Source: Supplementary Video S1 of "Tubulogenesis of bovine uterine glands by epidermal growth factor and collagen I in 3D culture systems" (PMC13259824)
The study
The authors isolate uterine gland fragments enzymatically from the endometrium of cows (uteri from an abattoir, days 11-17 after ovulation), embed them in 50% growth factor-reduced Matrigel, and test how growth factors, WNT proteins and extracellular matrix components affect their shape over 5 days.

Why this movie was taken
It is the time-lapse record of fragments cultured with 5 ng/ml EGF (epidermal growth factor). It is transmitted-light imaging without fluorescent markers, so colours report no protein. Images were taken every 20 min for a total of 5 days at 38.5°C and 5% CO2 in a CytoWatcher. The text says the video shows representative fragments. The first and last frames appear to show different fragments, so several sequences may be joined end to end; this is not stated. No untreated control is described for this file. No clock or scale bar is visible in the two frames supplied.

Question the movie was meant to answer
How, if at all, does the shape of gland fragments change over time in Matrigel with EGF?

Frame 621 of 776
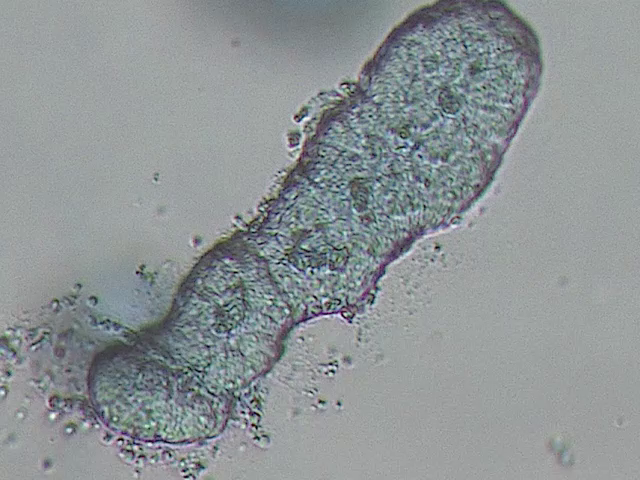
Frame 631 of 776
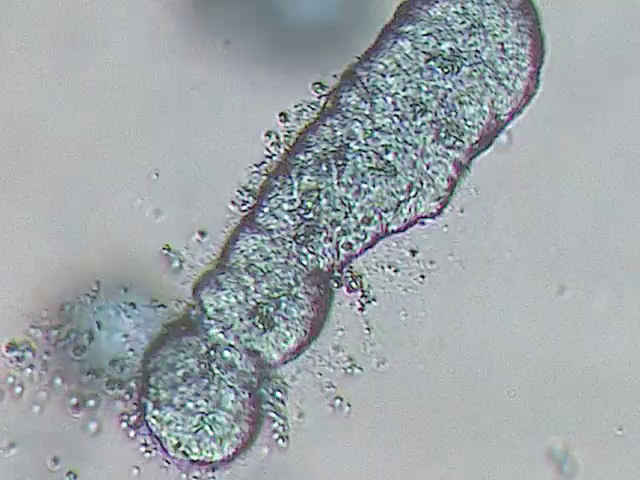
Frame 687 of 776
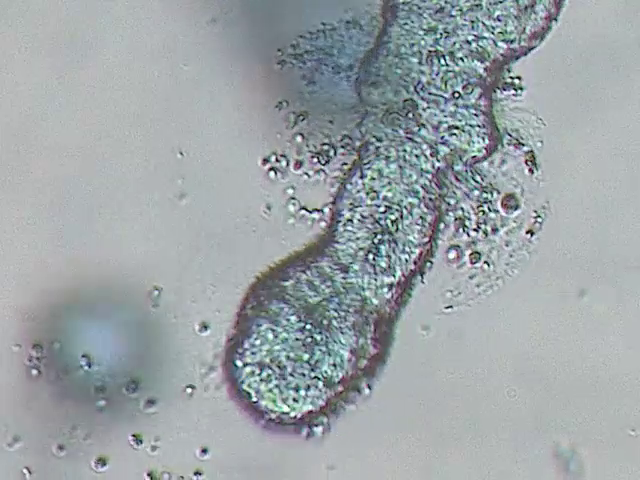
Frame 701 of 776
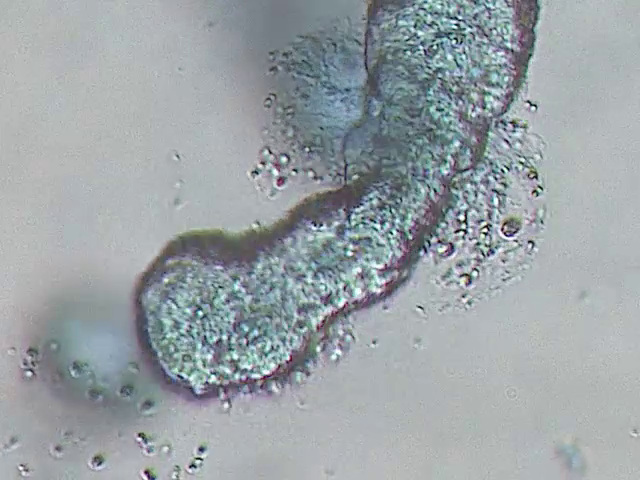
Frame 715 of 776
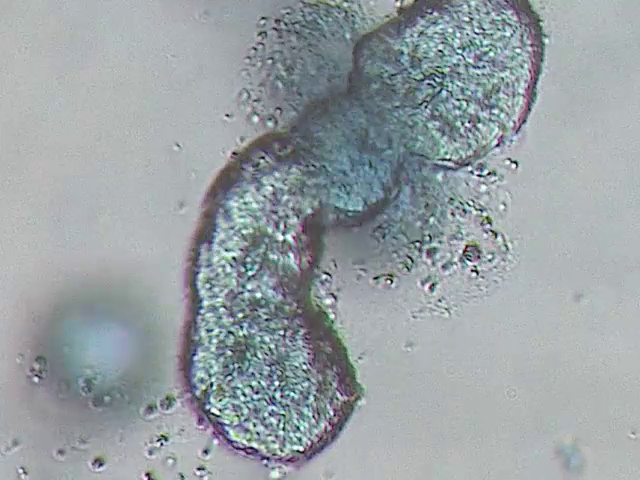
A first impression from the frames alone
A second, out-of-plane body may travel across the gland, which would reinterpret the 'blurred middle segment'. Frames: a blurred body sits at the field edge near the front end at 620-642 and is closer to the gland by 664-701. A grey, defocused patch then lies over the middle segment at 708-743. A blurred ball is seen beyond the opposite flank at 752 and farther out at 775. These positions make one nearly continuous path, while another blurred body on the other side and the free cells stay almost fixed, so simple stage drift is unlikely. My notes explained the grey patch as gland epithelium bent out of focus. A second migrating fragment or spheroid in another plane explains patch, path and exit together. This is inference, but if right there are two migrating tissues here.

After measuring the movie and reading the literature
A second blurred tissue piece crosses the gland
Late in this film of a cultured cow womb gland, a second, out-of-focus body, probably another gland piece, travels across the filmed gland's image and comes out on the other side, so most of the grey patch on the gland is that body's shadow rather than a bend in the gland.

What cannot be tested comes first: the file has one focal plane, no label and no companion movie, so depth, contact and tissue identity stay inferred. The evidence is one crossing in one movie.

The crossing itself is there. From frame 623, just after the stage was re-centred, a blurred body lies at the upper edge beside the gland's front. It creeps down until about frame 703. A dim, blue, low-texture patch then slides through the gland, shadow appears beyond the opposite flank by 715, and a blurred ball moves away.

Three checks join these views. The same patch detector finds at most 459 px in sampled frames 475-655, but 7,670 to 15,411 px at 707-755, and almost nothing by 775. The entry side brightens between 703 and 719 as the shadow emerges opposite. The leading edge then advances almost linearly, 20.8 px/h for 9.3 h; all 24 variants of threshold, column and time window give 17.4-23.5 px/h. A debris mark moved at most about 10 px, so drift is excluded.

Some results temper this. The band is interrupted on two straight-line kymographs and smoothest along a hand-placed path. After 739 the patch centre turns back while the ball goes on, so the late patch may be the body's tail or blurred gland wall. And at 623-629 the blur's shading abuts the gland's clipped front, so an off-field link to the same gland is unlikely but not excluded.

The first reader's correction is therefore mostly right: the blurred middle segment is largely another body in another plane. That it is a second gland fragment is a comfortable inference, since it looks elongated and wells contain many fragments. Whether the two touch is not shown; the gland's flank made a similar excursion before the body crossed, which speaks against contact.

The paper uses the video for shrinkage, folding, elongation and branching, and neither its text as read nor its six figures report translocation. Fig 2B shows neighbours differing in arrangement and focus between days. The kind of event is known: chicken intestinal organoids with EGF in Matrigel translocate at 10-20 um/h and fuse on collision. What remains new is one instance in uterine gland culture. Four searches naming uterine glands or organoid migration found no earlier report. The use is mainly corrective: single-plane blur here should not be read as gland shape without checking for neighbours.

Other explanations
1. The gland's own middle bent out of focus, as the sole cause: about 4%. For: the gland kinks at 699-719, and the late patch (745-757) stops following the ball, so a partial contribution is likely. Against: the blur exists outside the outline before and after, and the patch appears as it arrives.
2. Two objects, one leaving while another emerges: about 5%. For: interrupted band on straight-line kymographs; no z-data. Against: no comparable patch before 667; coincident clearing and emergence; near-continuous band on offset +40 and the curved path.
3. An out-of-plane branch of the same gland: about 5%. For: EGF glands branch, and a closer look shows the blur's shading abutting the front's left shoulder with the tip clipped by the field edge, so the clear gap claimed in my first report does not hold. Against: no connecting limb is visible, and the entry side clears afterwards.
4. Drift or focus change: about 1%. Debris moves at most about 10 px; the edge moves more than 400 px.

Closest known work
PMC6514079 (opened): chicken embryo intestinal organoids in 1:1 Matrigel with EGF; about one in ten moved at 10-20 um/h, movers were often elongated, collisions led to fusion. Same: whole epithelial fragments translocate through Matrigel. Left as new: one instance in bovine uterine gland culture where a body's image crosses another gland and comes out the other side.
PMC10903482 (abstract only): collective oscillatory and rotational migration within human mammary organoids, not one organoid passing another.
PMC13259824 (source, opened): shape change only.

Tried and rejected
Contact test: right-flank positions at three rows were erratic before 725 and decide nothing; the earlier excursion argues against contact. The claim of a gap between blur and gland front was withdrawn after a check. 'Second ball stays fixed' was narrowed to 'does not cross'. Whole-field thresholded centroids merged with the gland and were dropped. Template tracking of the ball was poor before about 660 (r 0.32-0.48). The fan-cell anchor failed. No scale bar: comparing tube width with Fig 2B by eye suggests very roughly 0.8-0.9 um/px, or about 15-20 um/h; not a measurement.

